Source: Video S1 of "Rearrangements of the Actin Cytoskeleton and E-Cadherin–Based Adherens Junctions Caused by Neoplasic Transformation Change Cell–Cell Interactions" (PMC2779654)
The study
The authors compare a nontransformed epithelial line from rat liver, IAR-2, with two lines descended from it, IAR-6-1 (transformed with the carcinogen dimethylnitrosamine) and IAR1170 (transformed with N-RasG12D). They use live imaging, staining for actin and cadherins, and inhibition of Rho-family signalling to study how the cells touch and adhere to each other.

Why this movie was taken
It is the nontransformed reference in a set of time-lapse films of sparse cultures of the three lines. It shows a small island of untreated IAR-2 cells in culture medium. There is no fluorescent marker; the grey relief image appears to be differential interference contrast (DIC), which the methods describe for live imaging, so brightness does not report any protein. Single panel, with a clock in minutes at top right. Images are 5 min apart, from 0 to 195 min. No scale bar is visible in the frames supplied.

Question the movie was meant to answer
How do neighbouring nontransformed cells in an island behave over about three hours, at their contacts with each other and at their free outer edges?

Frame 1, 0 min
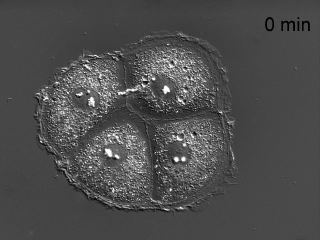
Four IAR-2 cells have joined into a small epithelial island, so each cell has two kinds of border: contacts with its neighbours and a free edge facing bare substrate. In epithelia generally, cadherins bind between neighbours and connect through catenins to actin, while Rac and Arp2/3 drive branched actin growth that pushes lamellipodia out at free edges, and Rho-driven myosin contraction sets tension. In nontransformed epithelial cells, a marginal actin bundle often runs along the whole rim of such an island. The film asks whether these contacts hold and whether protrusion stays confined to the outer edge, as a reference for the transformed lines.

At the start the island is cohesive and well spread. The cells meet along thin, continuous lines without visible gaps, flanked by smooth, organelle-poor cytoplasm, whereas the free perimeter carries a thin lamella with ruffled folds, suggesting active protrusion there; one frame cannot show movement. Each cell has an interphase nucleus with prominent nucleoli, surrounded by granular, organelle-rich cytoplasm. An irregular strand crosses the contact between the two upper cells; it could be a surface fold or a remnant of division, and only later frames may tell. Actin and cadherin are not labelled, so their arrangement here is inferred.

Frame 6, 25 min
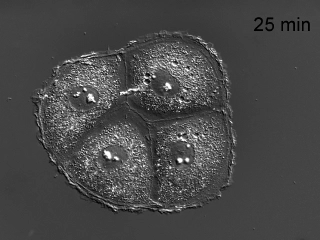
The four cells keep their mutual borders almost fixed while their free edges keep remodelling, so protrusive activity is largely restricted to the side facing bare substrate. Around the perimeter, ruffles change shape and position from one 5-min image to the next, yet the island gains only about 1 to 2% in area. The thin, ragged sheet along the outer sides of the two right-hand cells folds into thicker, tighter ruffles without lasting loss of reach. The upper edge of the left cell has drawn into a smoother, taut-looking arc. Actin-driven extension is therefore probably being balanced by retraction or folding back, with tension in a marginal actin bundle a plausible but unlabelled cause of the smooth arc.

The contact lines and their junctions stay continuous, with no gaps opening, consistent with stable cadherin adhesion under balanced tension. The strand between the upper cells persists in nearly the same place, which makes a transient ruffle less likely; a division remnant or a lasting surface fold remains possible.

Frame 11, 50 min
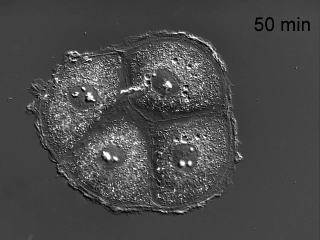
The island now concentrates its protrusive activity into a few local bursts along the free rim, while its cell-cell contacts put out no ruffles. The left cell folds its margin into a ruffle cluster at its upper outer corner from about 35 min, then throws out tufts at its far left tip by 45 to 50 min. The lower right cell raises a smaller tuft on its outer side over the last 10 min. These sites probably reflect local Rac and Arp2/3-driven actin assembly, with poorly anchored lamella lifting and folding back; that would explain why vigorous ruffling brings only about 4% more area in 25 min. The left cell's upper edge near its neighbour stays straight, so any tension there does not prevent protrusion farther along the same edge.

The contacts are quiet but not rigid. The central junction edges toward the right-hand cells, so the short contact between the upper right and lower left cells grows longer, and the lower right nucleus shifts slightly outward. No gap opens, so adhesion probably accommodates this shift. The strand between the upper cells persists, further weakening the transient-ruffle explanation, but its identity remains unresolved.

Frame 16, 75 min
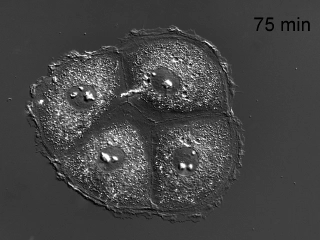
The island now turns some of its local ruffling into modest, flat extension, gaining another 6 to 8% of its starting area. The lower right cell advances most: from about 55 to 65 min it puts out a ragged fringe along its outer and lower margins, and by 75 min this has become a broader thin lamella beyond its earlier edge. At the left cell's far tip, the folded tufts give way to a flatter sheet. New protrusion probably gains substrate adhesions here instead of folding back.

A fine line parallel to the rim persists inside the new lamella and continues past the contact between the two right-hand cells. This would suit a marginal actin bundle, with branched actin protruding outside it, though actin is unlabelled; in the related normal line IAR-20, islands do carry such a bundle at their free edges [PMC7140442]. The left cell's once-straight upper edge now ruffles up to its neighbour, so whatever tension shaped it does not block protrusion.

No contact opens a gap. The lower right nucleus and the central junction have moved only a little since 50 min, but both continue toward the side where these cells protrude, so the interior is probably being drawn slowly along with the rim.

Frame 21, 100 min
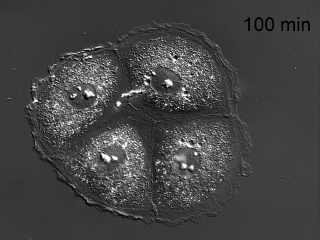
The two right-hand cells and the upper cell's outer margin carry the island's spreading further, and the contacts lengthen along with the rim instead of being left behind. The upper right cell widens its lamella along its top and outer side, most clearly from about 85 min, and the lower right cell extends lobed, flap-like protrusions outward by 100 min. The left cell gains little, and the lower left rim keeps its smooth arc, so neighbours sharing one island still differ in net protrusion, probably through local differences in Rac-driven actin assembly and substrate anchorage.

The outer ends of the contacts follow unevenly. Between the two right-hand cells the contact line reaches the new edge, where the rim steps outward because the lower cell projects farther. Between the two lower cells the distinct part of the line has also moved outward but stops just short of the rim, inside a lamella that shows no split. New adhesion probably forms between adjoining lamellae as they advance side by side, with the visible junction maturing slightly later. The central junction stays almost fixed in this interval. The line inside the upper right rim remains near its old position as lamella widens beyond it, still consistent with a marginal bundle.

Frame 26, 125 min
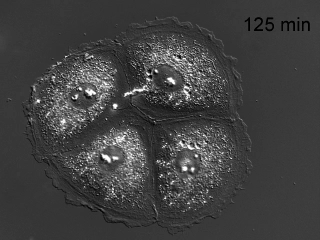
The lower left cell, until now a smooth and weakly protrusive sector, joins the spreading. Mostly after about 110 min its taut arc gives way to a broad, scalloped lamella, and the left cell also puts a flat sheet beyond its upper edge near its neighbour. The earlier contrast between active and quiet edges was therefore temporary, and the island gains about 7 to 8% of its starting area in 25 min. Rac and Arp2/3-driven assembly has probably gained over retraction here. The old rim persists as a line inside the new lamella, so the putative marginal bundle apparently stays put while protrusion proceeds outside it.

Where the two lower cells meet, lamellae now bulge on both sides of the contact's outer end, leaving a small notch; the contact may lag behind the fastest protrusion. It does not split inward, and the central junctions hold. From about 115 min the contact lines bordering the upper right cell look crisper and in places doubled. Narrow overlap, paired actin bundles along the two membranes, or a slight focus change could each do this. The strand persists; the bright body beside its tip appeared only at about 100 min, so it is probably attached debris, separate from the strand.

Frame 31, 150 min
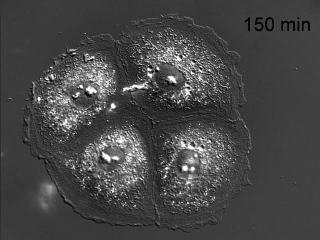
The lower left cell consolidates its recent protrusion. By 150 min its scalloped margin has become a broad, smoother lamella that keeps most of its gain and fills in farther along the lower rim. Protrusion and retraction are probably more evenly balanced along this edge, with new substrate adhesions holding the sheet. Granular organelles also withdraw from its corner beside the left cell, perhaps as actin-rich cortex excludes them from a wider peripheral zone.

The left cell does two things along one margin: it extends a flat sheet beside its upper neighbour while folding ruffle tufts farther out from about 135 to 140 min, consistent with local differences in anchorage.

The notch between the two lower cells has nearly closed, and their contact again reaches the rim, so its lag was temporary. A notch now marks the outer end of the contact between the two upper cells, where lamellae bulge on either side. The central junctions stay in place without gaps.

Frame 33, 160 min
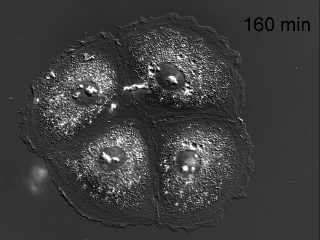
The left cell and the lower right cell now lead the island's protrusion, pushing out from opposite sides while the joined interior stays still. At the left cell's far tip, a ragged, thin fringe moves beyond the earlier edge by 160 min. The lower right cell gains narrow lamella along its outer side, and a pointed flap forms at its lower outer corner. Rac and Arp2/3-driven assembly probably exceeds retraction at these sites, while the uneven outline suggests patchy substrate anchorage. The lower left cell largely keeps its previous gain, consistent with a consolidated, well-adhered edge.

The left cell's sheet beside its upper neighbour now carries a ruffled fold at its margin, so flat extension there is turning partly into ruffling. The upper right lamella fills in toward their shared contact, but the small notch at its outer end remains. This notch does not deepen into a split, and the central junctions stay continuous, so opposing protrusion on the two flanks does not visibly pull the cells apart.

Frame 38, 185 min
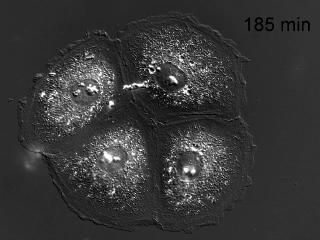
The left cell turns the ragged fringe at its far tip into a broader, more continuous lamella, mostly by about 170 min, with small further gains afterwards. This suggests that substrate adhesions are holding patchy actin-driven extension. The sheet now bulges around the outer end of its contact with the lower left cell, leaving a re-entrant corner. Fine lines converge on that corner, perhaps actin bundles under tension where the rim meets the junction, but actin is unlabelled and drifting debris partly hides the site. Granular organelles spread back into the lower left cell's nearby corner, so its clearing at 150 min was temporary.

Along its upper outer margin, the left cell keeps folding ruffle tufts. The lower right cell loses its pointed flap as its outer corner fills into a rounder edge, so such flaps can be absorbed into a continuous lamella. The lower left rim advances little.

Small notches persist at the upper contact and reappear at the lower one, but none splits inward. From 165 min a second line runs inside the upper right cell, parallel to its contact with the lower right cell. A circumferential actin bundle would suit this, as seen along linear junctions in related IAR-20 cells [PMC7140442], though a surface fold or narrow overlap is also possible.

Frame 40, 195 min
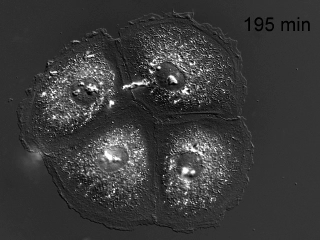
The island ends the film in a near steady state: its free rim keeps turning over protrusions, while the four cells hold their mutual contacts. In these last 10 min the upper right cell loses the small spike on its outer side, which gives way to a more even lamella, and raises an angular flap at its upper margin. The left cell rearranges its ruffle tufts along the upper outer edge but gains little ground, and the whole island gains only about 1%. Assembly and retraction are probably close to balance again after the earlier spreading.

The small notch at the outer end of the upper contact remains without splitting inward, and the junction between the right-hand cells still reaches the rim, with the second line beside it still present. Over the whole film the island has grown by about a third, protrusion stays on free edges, and no cell detaches. The contacts lengthen with the advancing lamellae, and the short inner contact between the upper right and lower left cells has also lengthened. The two right-hand nuclei have moved outward by about half a nuclear diameter, so adhesion holds while the interior slowly rearranges. This fits stable cadherin adhesion coupled to actin bundles, though neither is labelled. The strand between the upper cells persists to the end, unexplained.

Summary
Four IAR-2 cells stay joined as one epithelial sheet while their free rims push, fold back and spread. In such cells, cadherins linked to actin hold the contacts, Rac and Arp2/3 drive lamellipodia, and myosin tension opposes extension; none of these is labelled here. At 0 min the contacts are continuous and the perimeter ruffles. Until about 50 min ruffling adds only about 5% to the island's area, with tufts bursting out locally on the left and lower right cells. From about 55 to 125 min the cells add flat lamella, first mainly the lower right cell, then the upper right, and finally the lower left cell, whose smooth arc becomes scalloped; the area is then about 25% above the start. From 125 to 160 min the lower left edge consolidates, and by 170 to 180 min the left tip's ragged fringe has filled in. By 195 min the island is about a third larger and spreading has slowed. The contacts have lengthened with the rim, and the right-hand nuclei have moved outward by about half a nuclear diameter. Protrusion has probably come to outweigh retraction, then neared balance.

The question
Neighbouring cells keep stable, continuous contacts for the whole film, while protrusion is largely confined to their free outer edges. No cell separates or visibly crawls over a neighbour. Comparing 0, 125 and 195 min shows this best: the outer ends of the contacts advance with the lamellae, and the small notches at 125, 160 and 195 min do not split inward. Stable does not mean rigid: the short contact between the upper right and lower left cells lengthens by roughly a third, mostly in the first 75 min. Related normal IAR-20 cells likewise show no pseudopodia at mature contacts (contact paralysis), with linear junctions on circumferential actin bundles and a marginal bundle at free edges [PMC7140442]. In the study's companion GFP-E-cadherin film, IAR-2 contacts also keep E-cadherin in continuous lines. The movie answers the behavioural question clearly for this one island, but the mechanism only partly: cadherin, actin and tension are inferred, and fine overlap at contacts could escape DIC.

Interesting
1. Broad organelle-poor zones open at the rim and beside contacts (0 versus 195 min). At the rim they arise mainly because lamellae outrun the granules, which in the right-hand cells spread outward too; beside the lower right cell's contacts the granules do withdraw. Actin-rich cortex may exclude organelles, or microtubule transport may reposition them; thinning could also contribute. The change is clear, its cause uncertain. Imaging mitochondria, microtubules and actin, with nocodazole or dynein inhibition, would test this.

2. Spreading is slow at first, speeds up after about 50 min and eventually involves all four cells. They may share a mechanical or chemical signal, or be recovering from handling, medium change or illumination. The sequence is visible; coordination is only a guess. Longer recordings after equilibration, single-cell controls and a Rac biosensor could separate these possibilities.

3. Lines bordering the upper right cell double from about 115 min, and from 165 min a second line runs beside its contact with the lower right cell. Circumferential actin bundles, narrow overlap or a surface fold could explain this; focus may contribute. Imaging actin, E-cadherin and membrane in three dimensions would decide.

4. The strand crossing the upper contact persists throughout. It could be a division remnant, a surface fold or attached material. Its persistence is certain, its identity unknown. Filming from the preceding division, then staining tubulin and midbody proteins, would help decide.

